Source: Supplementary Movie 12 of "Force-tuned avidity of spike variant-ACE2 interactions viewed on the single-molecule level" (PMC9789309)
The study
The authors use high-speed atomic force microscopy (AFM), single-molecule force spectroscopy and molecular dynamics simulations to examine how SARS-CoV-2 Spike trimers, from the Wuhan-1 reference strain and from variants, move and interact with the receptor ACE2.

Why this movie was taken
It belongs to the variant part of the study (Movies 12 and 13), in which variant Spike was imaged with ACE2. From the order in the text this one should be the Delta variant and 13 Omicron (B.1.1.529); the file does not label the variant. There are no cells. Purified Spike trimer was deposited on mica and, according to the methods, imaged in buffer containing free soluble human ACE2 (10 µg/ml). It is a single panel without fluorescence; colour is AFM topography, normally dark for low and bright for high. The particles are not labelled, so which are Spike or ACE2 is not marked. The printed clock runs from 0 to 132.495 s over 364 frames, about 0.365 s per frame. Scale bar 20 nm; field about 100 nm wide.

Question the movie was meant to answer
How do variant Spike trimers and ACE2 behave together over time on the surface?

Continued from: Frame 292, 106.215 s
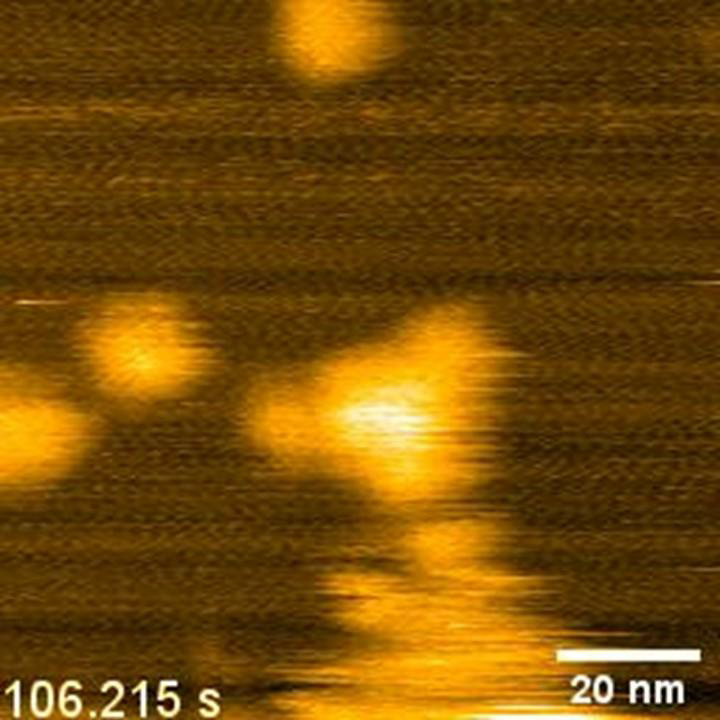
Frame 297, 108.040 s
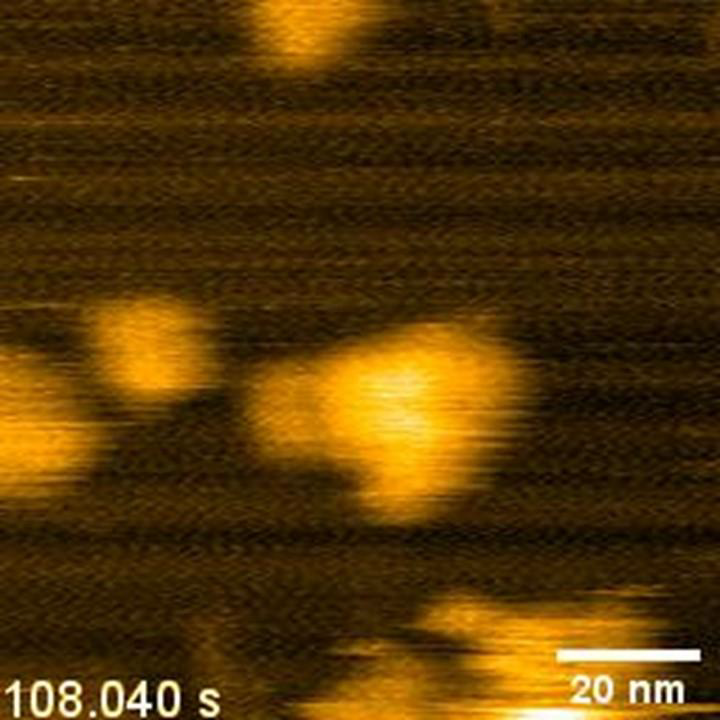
The Spike trimer loosens the end of its opposite arm and takes it back within about 0.7 s. At 106.580 s the arm's tip becomes a few faint streaks separated from the core by a thin gap. By 106.945 s it is a ragged lobe touching the core and leaning toward the flank partner, and by 107.310 s it has swung roughly 13 nm outward into a joined arm. It then packs into a broad shoulder by 107.675 s. White, orange and red arrowheads follow these three states, which fits released, re-attached and bound, the order already seen on the flank arm. The authors thus probably place ACE2 on this arm as well, so what I called simple flexing may include receptor rocking or brief release and rebinding. The speed favours a retained receptor over a new one from solution, although an S1 arm swinging by itself or pushed by the tip would look similar.

The flank partner stays attached. The neighbour's knob withdraws, widening its gap from the lower projection to 7-11 nm, so this approach too ends without visible capture.

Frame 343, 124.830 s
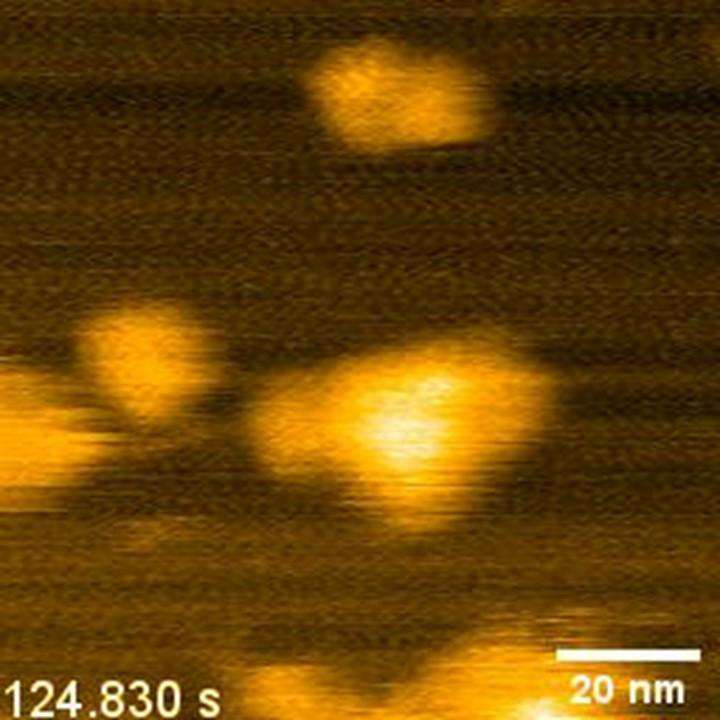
The Spike trimer swings its opposite arm through a wide arc and back, while a large neighbour twice bridges briefly to its lower projection. The arm lies outward through 109.135 s. At 109.500 s its end is streaked, and at 109.865 s faint streaks stand clear of the core (white arrowhead) while a stub still points outward; by 110.230 s it is an upright knob (orange). Return in one scan again favours a retained partner over a new one. It stays mostly upright through 118.625 s, then blunts, grows ragged at 121.910 s and lies outward again by 124.830 s. The core and separate rounded particle barely move, so this is a hinge-like motion of S1, perhaps carrying ACE2, rather than whole-trimer rotation. The flank partner narrows to a necked lobe and re-broadens without leaving.

A faint streak beyond the lower projection at 109.135 s also earns a white arrowhead. The large neighbour sends a thin bridge to this projection at 115.705 s and a stronger one at 120.815 s. Each lasts a single scan, with a clear gap by 116.070 and 121.180 s, so contact is likely but brief. By 124.830 s the neighbour lies well away, with no lasting capture.

The particle far from the trimer, now wholly in view, is two-lobed and about 25 by 16 nm. It could be paired receptors or a Spike fragment, and it never reaches the trimer.

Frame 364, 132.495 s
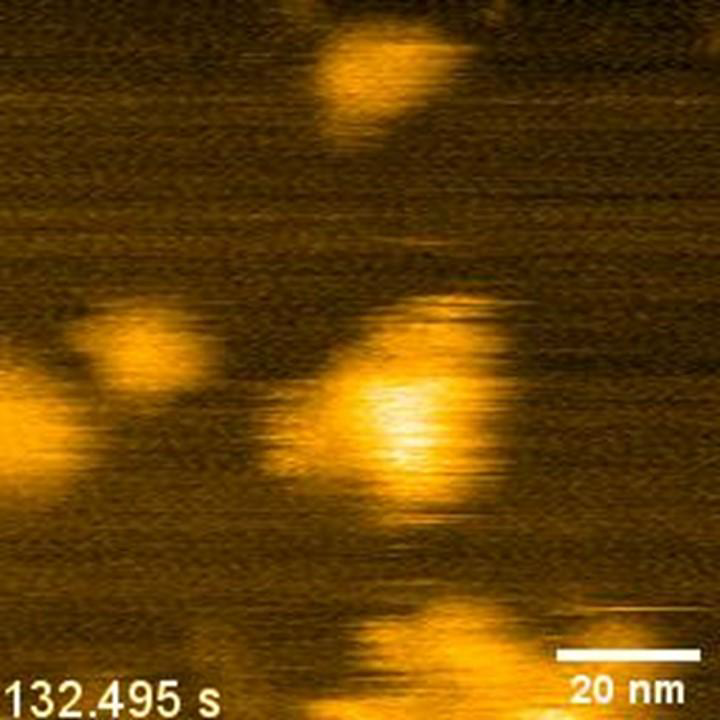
The Spike trimer ends the movie still holding its flank partner and swinging its opposite arm, with no lasting release. The arm alternates between outward and upright poses from scan to scan (upright at 125.195 s, outward at 125.925 s) and is a joined knob from 126.655 to 127.750 s (red arrowhead). At 129.575 s only a thin streak lies beyond its shortened end and the arrowhead is white; at 129.940 s it is broader, ragged and joined again (orange). That is one more apparent release and re-attachment within a scan, or simply a swing beneath the tip. The flank partner goes from a necked lobe at 128.480 s to a tapering, streaked one, packs in by 131.400 s, and is ragged again at the end. Both probably flex on S1 hinges, perhaps with ACE2 retained, although neither is identified.

At 126.290 s a thin, streaky bridge joins the large neighbour to the lower projection, fainter than the one at 120.815 s, and a gap of about 8 nm opens by 127.385 s. If this was contact, it was again brief.

The far particle becomes compact, breaks up under the tip at 128.480 s and shifts position, so its two-lobed shape was not stable and paired receptors are less certain.

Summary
SARS-CoV-2 Spike is a trimeric fusion protein. From other work, a receptor-binding domain on each S1 subunit must tip "up" to engage ACE2. Here the probable trimer, lying on mica, keeps a persistent core and swings S1 arms that may carry ACE2. One flank arm sits low in most scans but swings up and back, for a scan or two at 1.460, 5.475 and 41.245 s, and for longer at 49.275-51.830, 77.745-79.205 and 86.140-87.235 s. When it is up, its low site is nearly empty. It packs against the core at 21-25 s and stands apart but touching from about 28.8 to 31.4 s. The opposite arm swings just as freely; its tip looks detached at 106.580, 109.865 and 129.575 s and is back within a scan. An ACE2-sized visitor comes close at 70-80 s, and a larger neighbour bridges to the lower projection for single scans at 115.705, 120.815 and 126.290 s, without lasting capture. At 132.495 s both arms are ragged but attached. Flexible S1 arms, perhaps with retained receptors, explain this best, although tip forces may contribute.

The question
The movie answers partly. It shows one long-lived complex whose arms loosen, swing and re-dock for 132 s. The authors' arrowheads turn white in 13 short episodes and orange straight afterwards in 11 of them, so they probably read repeated ACE2 release and re-attachment. Sub-second returns are too fast for a new receptor from solution: at roughly 100 nM, published Delta on-rates imply about 24 s to 3 min (PMC13528683, PMC9261887), though sliding on mica could be quicker. Published Delta off-rates range so widely, implying bound times from about 20 s to hours, that retention throughout is plausible but not assured. Spike without receptor shows similar arm lengths and arc-like swings (PMC13528683), so the movie does not prove ACE2 binding, count receptors or exclude S1 flexing alone. Nor can one unlabelled trimer show behaviour specific to Delta.

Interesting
First, white scans often coincide with the flank arm swinging up (1.460, 5.110, 41.245, 77.745 s), and at 86.140-87.600 s the same arc is followed scan by scan without a white mark. Some apparent releases may therefore be arm swings. Confidence is moderate. Imaging the same Spike alone, washing out free ACE2 and labelling ACE2 would test it.

Second, particles come within a few nanometres, or touch briefly, without lasting capture (70.080, 79.935 and 120.815 s). Closed or occupied domains, or poor orientation on mica, might limit binding. I am fairly sure of the approaches but not of the cause. Tagged ACE2, a binding-dead mutant and Spike locked closed or open would separate these.

Third, the arms seem to move independently. They shift in the same sense at 77.745 and 79.570 s, but over the whole movie their scan-to-scan turns are uncorrelated (r about -0.06). That argues against rigid rotation of the trimer and for separate hinges, which might let one arm search for a receptor while another holds on. Confidence is moderate for the independence in this one trimer and low for the function. Tracking many trimers, with and without cross-linked arms, would test it.

